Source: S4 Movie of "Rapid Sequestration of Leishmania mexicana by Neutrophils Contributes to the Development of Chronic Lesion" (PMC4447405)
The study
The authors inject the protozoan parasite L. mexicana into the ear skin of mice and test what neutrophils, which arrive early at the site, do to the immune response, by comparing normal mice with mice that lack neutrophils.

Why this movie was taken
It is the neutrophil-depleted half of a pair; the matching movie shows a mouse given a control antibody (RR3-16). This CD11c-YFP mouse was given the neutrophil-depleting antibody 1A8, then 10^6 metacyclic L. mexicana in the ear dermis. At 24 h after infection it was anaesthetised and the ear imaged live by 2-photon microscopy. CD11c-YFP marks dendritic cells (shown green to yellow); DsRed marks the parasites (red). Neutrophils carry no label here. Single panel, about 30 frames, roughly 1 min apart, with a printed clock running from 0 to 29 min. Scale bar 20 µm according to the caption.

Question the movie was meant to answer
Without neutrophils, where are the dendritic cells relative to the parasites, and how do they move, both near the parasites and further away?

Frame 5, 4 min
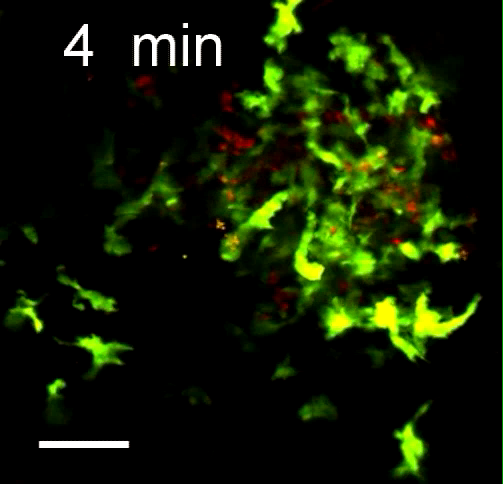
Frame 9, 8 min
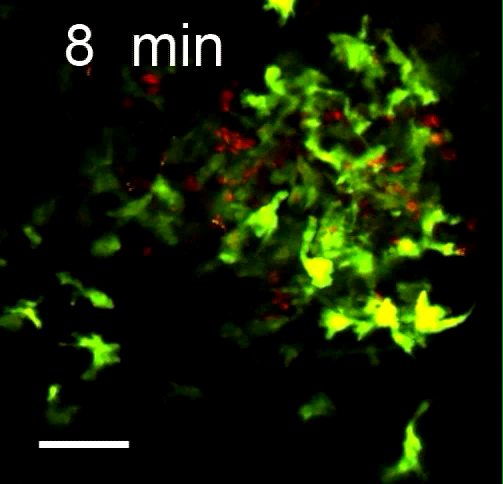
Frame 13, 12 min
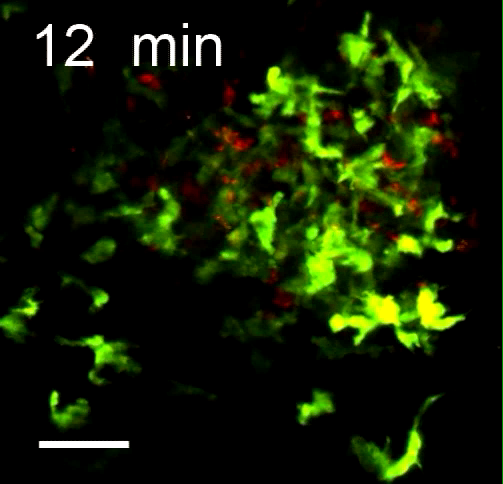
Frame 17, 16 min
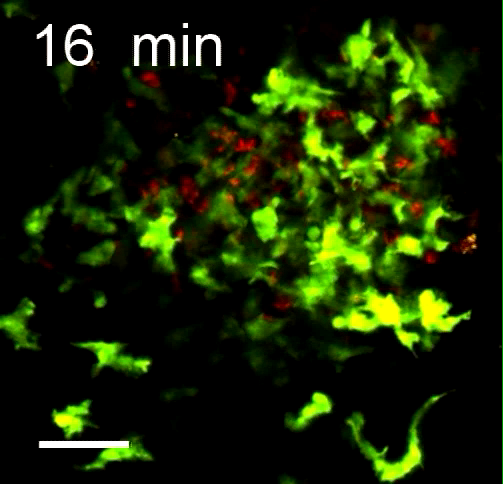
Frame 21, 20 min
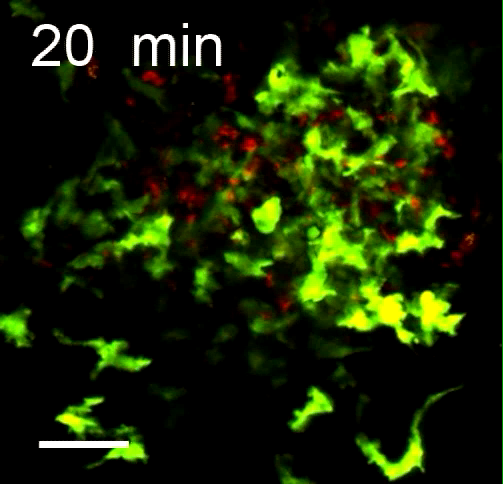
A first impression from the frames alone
One DsRed parasite signal travels along the rim while nearly all others stay still. Seen: a DsRed spot appears at successive positions above the rim cells, moves from one cell top to the next (about 3-13 min), then crosses the gap inward by 16-18 min. It pauses beside several dendritic cells without staying. It is uncertain around 10-11 min, so the track may join two spots. Known: 2-3 µm/min is far slower than free promastigote swimming and suits a crawling host cell. Inference: an unlabelled phagocyte, such as a monocyte or a residual neutrophil, carries the parasite past dendritic cells and does not hand it over. This would be a route of parasite movement that the YFP label misses.

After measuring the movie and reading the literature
A parasite moves past dendritic cells, probably carried
In a mouse ear lacking neutrophils, one parasite signal travels past several dendritic cells among mostly still parasites; its carrier cannot be seen, but a monocyte is the likeliest, because one labelled cell of that kind carries parasite signal in a sister movie.

When neutrophils are removed, dendritic cells crowd around L. mexicana and slow down. Nearly all parasite signals in this movie also stay put. One, in one movie, does not. It leaves the lower core at about 1 min, runs along the tops of the bright rim dendritic cells, then crosses a dark gap and reaches another YFP cell at about 16-18 min.

The motion is real for f7-f18 and probable for f2-f6. The spot is detected in 18 of 18 frames, at places otherwise dark in 17 of 18. The doubtful link at f11-f12 is explained by saturated YFP beside the spot; two stationary spots that could mimic a jump are visible beside it in f11. Chains this long never arose in 300 shuffles of frame order over 8 frames or more. The exception, f6, overlaps a stationary spot, so the early part rests on continuity alone.

What carries it is not seen. In the gap, YFP under the spot is 2-4 of 255 in 4 of 4 frames, though it is higher where the spot touches YFP cells. S2, from another depleted ear, labels LyzM-GFP cells, and there one GFP-positive, YFP-negative cell with DsRed inside its outline moves across f9-f15. That is one example picked by eye; across all S2 tracks, moving red was not significantly tied to GFP, and the automatic search found no long mover. The paper's cytometry favours a monocyte: most infected cells in depleted ears are Ly6C-high monocytes and few are neutrophils, and many LyzM+ Ly6G- cells remain. A monocyte is therefore the best inference, at about 65%; a CD11c-low cell below the display floor is the main rival.

Two parts of the claim do not stand. 'Does not hand it over' is untested: the end of the track touches a YFP cell and mixes with other fragments. And it is not special to depletion: the control S3 movie has a mover in YFP-dark space too.

The speed is uncertain. The captioned bar gives about 2.2 um/min; Fig 5D, the same scene, implies a bar near 50 um and about 5 um/min. Both suit a crawling leukocyte.

The paper plots parasites at one time and tracks only dendritic cells, so this motion is not plotted, although infected monocytes are counted. Related work films L. major passing from CD11c cells to new phagocytes. A moving infected phagocyte is expected; this is one more case, in a new setting.

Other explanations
1. A dim or thin process of a CD11c-YFP cell, or a CD11c-low monocyte-derived cell below the display floor (about 17%): for, the spot hugs rim-cell edges in f9-f14, green rises at f13, f14 and f19, and about 20% of infected cells are CD11c+; against, green is 2-4 of 255 at f15-f18 while rim cells saturate. Display clipping stops exclusion.
2. Two or more stationary parasites appearing in turn through depth change (about 8%): for, blinking stationary spots exist at (356,298) and (391,289), and f6 overlaps one; against, they coexist with the mover in f11, 17 of 18 positions are otherwise dark, and no shuffle gave so long a path over 8 frames or more.
3. Residual neutrophil (about 6%): Ly6G+ cells are 0.2% in the depleted ear at 12 h and about 6-7% of DsRed+ cells at 24 h.
4. Free parasite moving or being pushed (about 4%): slow translation with pauses fits a crawling cell better, but 1-min sampling is not decisive.

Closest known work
Nearest: PMC4447405 (source, opened in passages and figures): infected Ly6C-high monocytes dominate without neutrophils; static counts, no parasite tracks. What is left as new is one motion track of a parasite in a YFP-negative position among slowed DCs at 24 h.
PMC6211768 (opened, passages): intravital 2-photon of L. major passing from CD11c-YFP cells to newly recruited monocytes over 1-2 h; same method and cell class, differs in species, stage (about 3 weeks) and focus on transfer.
PMC10443809 (opened, passages): direct L. major cell-to-cell transfer without a detectable extracellular phase; same method, different stage and question.
PMC2583051 (opened, passages): dermal DCs crawl at 3.7 um/min in the steady state, then stop and take up L. major with pseudopods extending at about 2.5 um/min, up to 50 um; similar speeds, but YFP-positive cells.
PMC8302578 (opened, passages): neutrophil speed near L. major within hours; different cell and time.
PMC8172142 (review, opened, passages): monocyte-derived cells are the main infected cells in the first days.
PMC7660907 (opened, keyword passages only): infected resident macrophages and neutrophils after sand fly bite; no carrying in those passages.

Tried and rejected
Against or null: red mobility versus LyzM-GFP in S2, Spearman 0.17, p 0.08, and mobility versus YFP 0.17, p 0.09, so moving red was no more tied to LyzM than to YFP; in the control S1 LyzM 0.30, p 0.001. Shuffled whole-field tracking showed no S1, S2 or S3 track beyond chance except borderline. The automatic chain test found no long mover in S2, and an automatic attempt to follow the S2 carrier failed, so it was measured from by-eye seeds, which is a selected example. S2 drifts 3-7 px per frame in f1-f5, before the carrier frames.
Method rejected: whole-field nearest-neighbour tracking in S4 gave extent 118 px against a shuffled 95th percentile of 74 px, but it stitched neighbouring spots and its straight-track criterion counted 0 real tracks; transient-only chains were used instead.
Not claimed: a possible pick-up in S2 f7-f8, where a LyzM-GFP cell meets a red spot beside a YFP cell, may be overlap in depth. Mover frequency with and without neutrophils could not be compared, since spot density, zoom and detectors differ.

